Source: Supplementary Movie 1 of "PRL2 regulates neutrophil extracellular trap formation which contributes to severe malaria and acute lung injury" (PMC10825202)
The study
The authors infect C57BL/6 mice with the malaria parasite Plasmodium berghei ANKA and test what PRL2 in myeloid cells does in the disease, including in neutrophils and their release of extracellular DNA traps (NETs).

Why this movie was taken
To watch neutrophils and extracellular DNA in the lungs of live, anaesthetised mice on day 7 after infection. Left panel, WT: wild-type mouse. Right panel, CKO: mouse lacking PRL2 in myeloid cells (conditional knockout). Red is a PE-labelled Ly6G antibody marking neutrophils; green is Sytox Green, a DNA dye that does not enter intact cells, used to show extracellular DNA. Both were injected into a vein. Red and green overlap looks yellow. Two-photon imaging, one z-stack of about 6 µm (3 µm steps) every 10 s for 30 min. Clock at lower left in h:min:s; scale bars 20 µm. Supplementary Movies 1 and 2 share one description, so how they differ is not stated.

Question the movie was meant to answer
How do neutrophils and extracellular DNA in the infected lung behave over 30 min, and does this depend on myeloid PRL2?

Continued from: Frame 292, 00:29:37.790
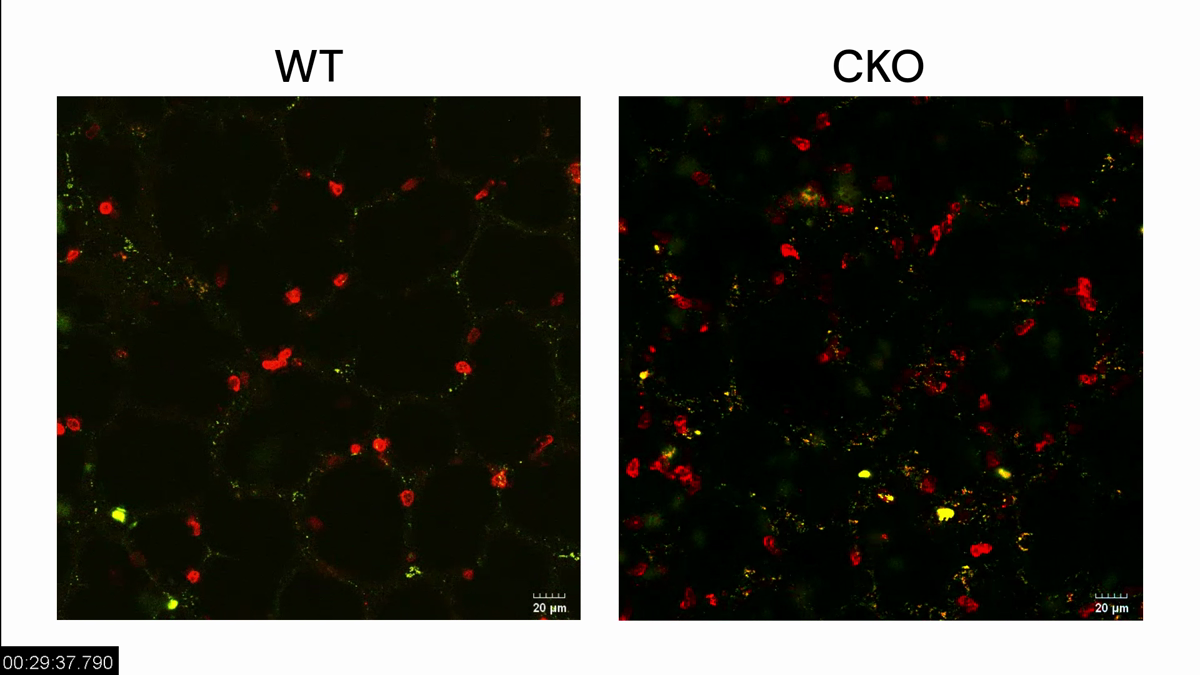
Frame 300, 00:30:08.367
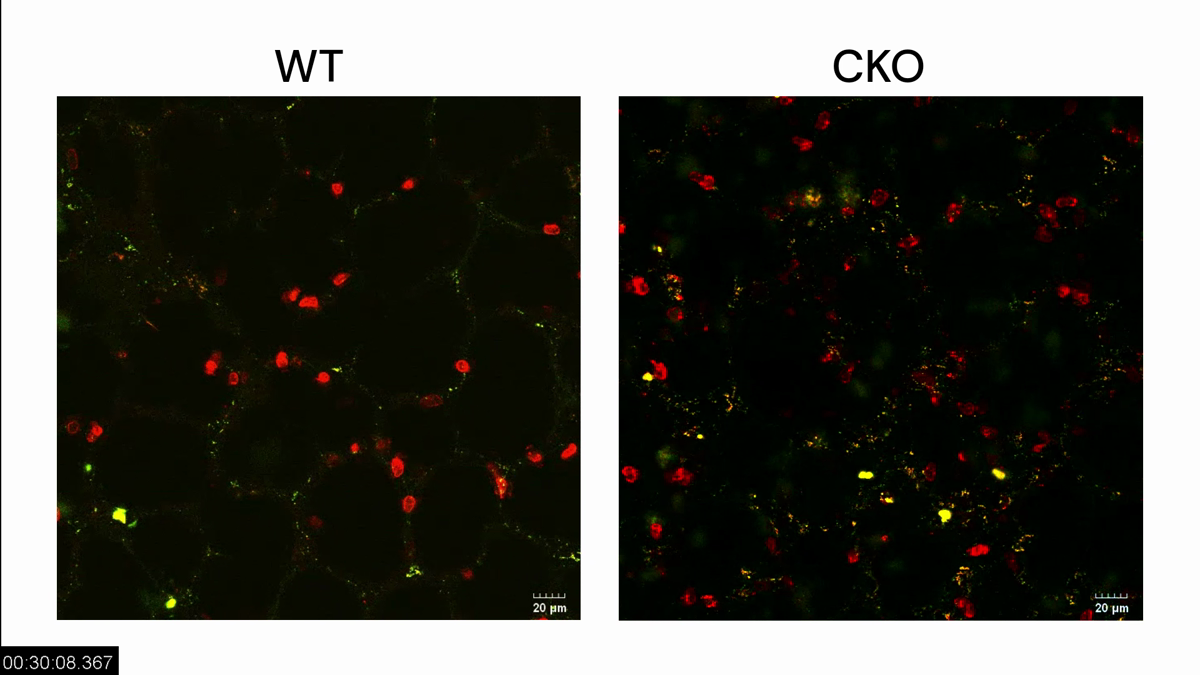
Wild-type neutrophils are still being released and caught at the same capillary stops as the recording ends. At the central junction the docked pair comes apart, leaving one cell in place, while a neutrophil lodges against the neighbour on the next septum; it could be the departed partner or a newcomer. On the septum above, a cell drawn out thin meets a held neutrophil and rounds up against it, as expected of a soft cell stopped by a narrowed segment, though adhesion could help. Another lodges just beyond the junction at the end. At the field's edge, a packed group of neutrophils that had held for about 13 minutes is gone in the last images, so even the longest wild-type arrest here was reversible. The neutrophil with Sytox-positive dots elongates, and the dots rearrange within its outline, so they probably belong to the cell.

Near the wild type's large double-positive body, the faint Sytox spot becomes bright and compact, then stays without spreading. It is probably the loose particle lodging again further down its septum, though a focus shift contributes or a new arrival is possible.

In the knockout, the long-packed pair loosens late, so that arrest also looks reversible, and one double-positive body becomes two-lobed while the large ones persist. Neither lung shows spreading DNA, leaving any PRL2 effect on NETs unresolved here.

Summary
Neutrophils in these infected lungs move through capillaries around the air spaces in stops and starts. Narrow segments probably make them deform and pause, though adhesion may add to the hold. In the wild type, files of three formed by 5:41, and a chain of four or five built up by 8:14 and collapsed within about 10 s. A lower jam formed by 23:00 and dispersed by about 24:40, and a group at the field's edge held for about 13 minutes before leaving at the end. The knockout showed similar jams by 28:06, and its long-packed pair loosened at the end. In both lungs, about 30% of positions holding a neutrophil still held one 90 s later, and under 20% or so after three minutes. Most neutrophils kept Sytox-negative interiors. Compact Sytox-positive bodies were present from the start: some stayed, while others arrived, shifted, became lobed or vanished. Dying cells, DNA-bearing debris, NET fragments or autofluorescent macrophages could all contribute. No strands visibly spread in either lung.

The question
The movie answers this partly. It shows reversible neutrophil arrest in both genotypes, with nearly the same turnover, so PRL2 loss has no clear effect on stopping here. It does not show an intact neutrophil releasing DNA. In Supplementary Movie 3, cultured neutrophils marked as making NETs fill with Sytox as compact discs over minutes, so absence of strands alone would not exclude NETs; but no neutrophil here was seen to fill in that way. New or brightening Sytox bodies appeared more often in the knockout (about 27 against 7), nearly always where no neutrophil had been sitting, which suggests arrival or focus more than release in view. The knockout field holds more double-positive bodies throughout (roughly 13 against 5 or 6), without growing over 30 min. The five further fields per genotype in Supplementary Movie 2 point the same way (averages about 7 against 1.5 at one threshold, with slight overlap at others). This supports more extracellular DNA without myeloid PRL2, already present before recording, but display settings differ between panels and overlap of Ly6G and Sytox does not prove NETs.

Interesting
1. Neutrophils repeatedly stop at the same capillary sites in both lungs. About twice as many 5 µm sites as expected by chance were occupied six or more separate times, which suggests that local narrowing, sticky endothelium or trapped parasitised red cells sets the stop. I am fairly confident of the reuse, less of the cause. Label plasma, endothelium and parasites, then compare dwell times after blocking integrins.

2. Some Sytox-positive material travels. A wild-type particle lodged by 18:25, hopped about 16 µm near 20:27, and probably moved a further 25 µm along the same septum by 29:37; knockout bodies moved, became lobed or crossed the field as a streak at about 0:45. They may be circulating DNA-bearing debris that lodges wherever neutrophils do. Confidence is moderate, since focus drift and 10 s sampling limit tracking. Use faster, deeper stacks, with DNase and citrullinated-histone labelling.

3. Neutrophils rest against Sytox-positive material for very different times: about a minute at a speck cluster (9:45, 15:21, 18:25), nearly three minutes at the particle (20:58 to 23:50), nearly seven minutes in all at a granular knockout body, and ten minutes for a capped cell that finally lost its clump (by 11:17). Most left with no visible dye uptake, so contact need not make them permeable; one wild-type cell kept Sytox-positive dots from about 27:00 to the end and might be clearing debris. The departures are clear, but true contact is uncertain. Track contacts in three dimensions, compare dwell with matched sites lacking bodies, and repeat after DNase.

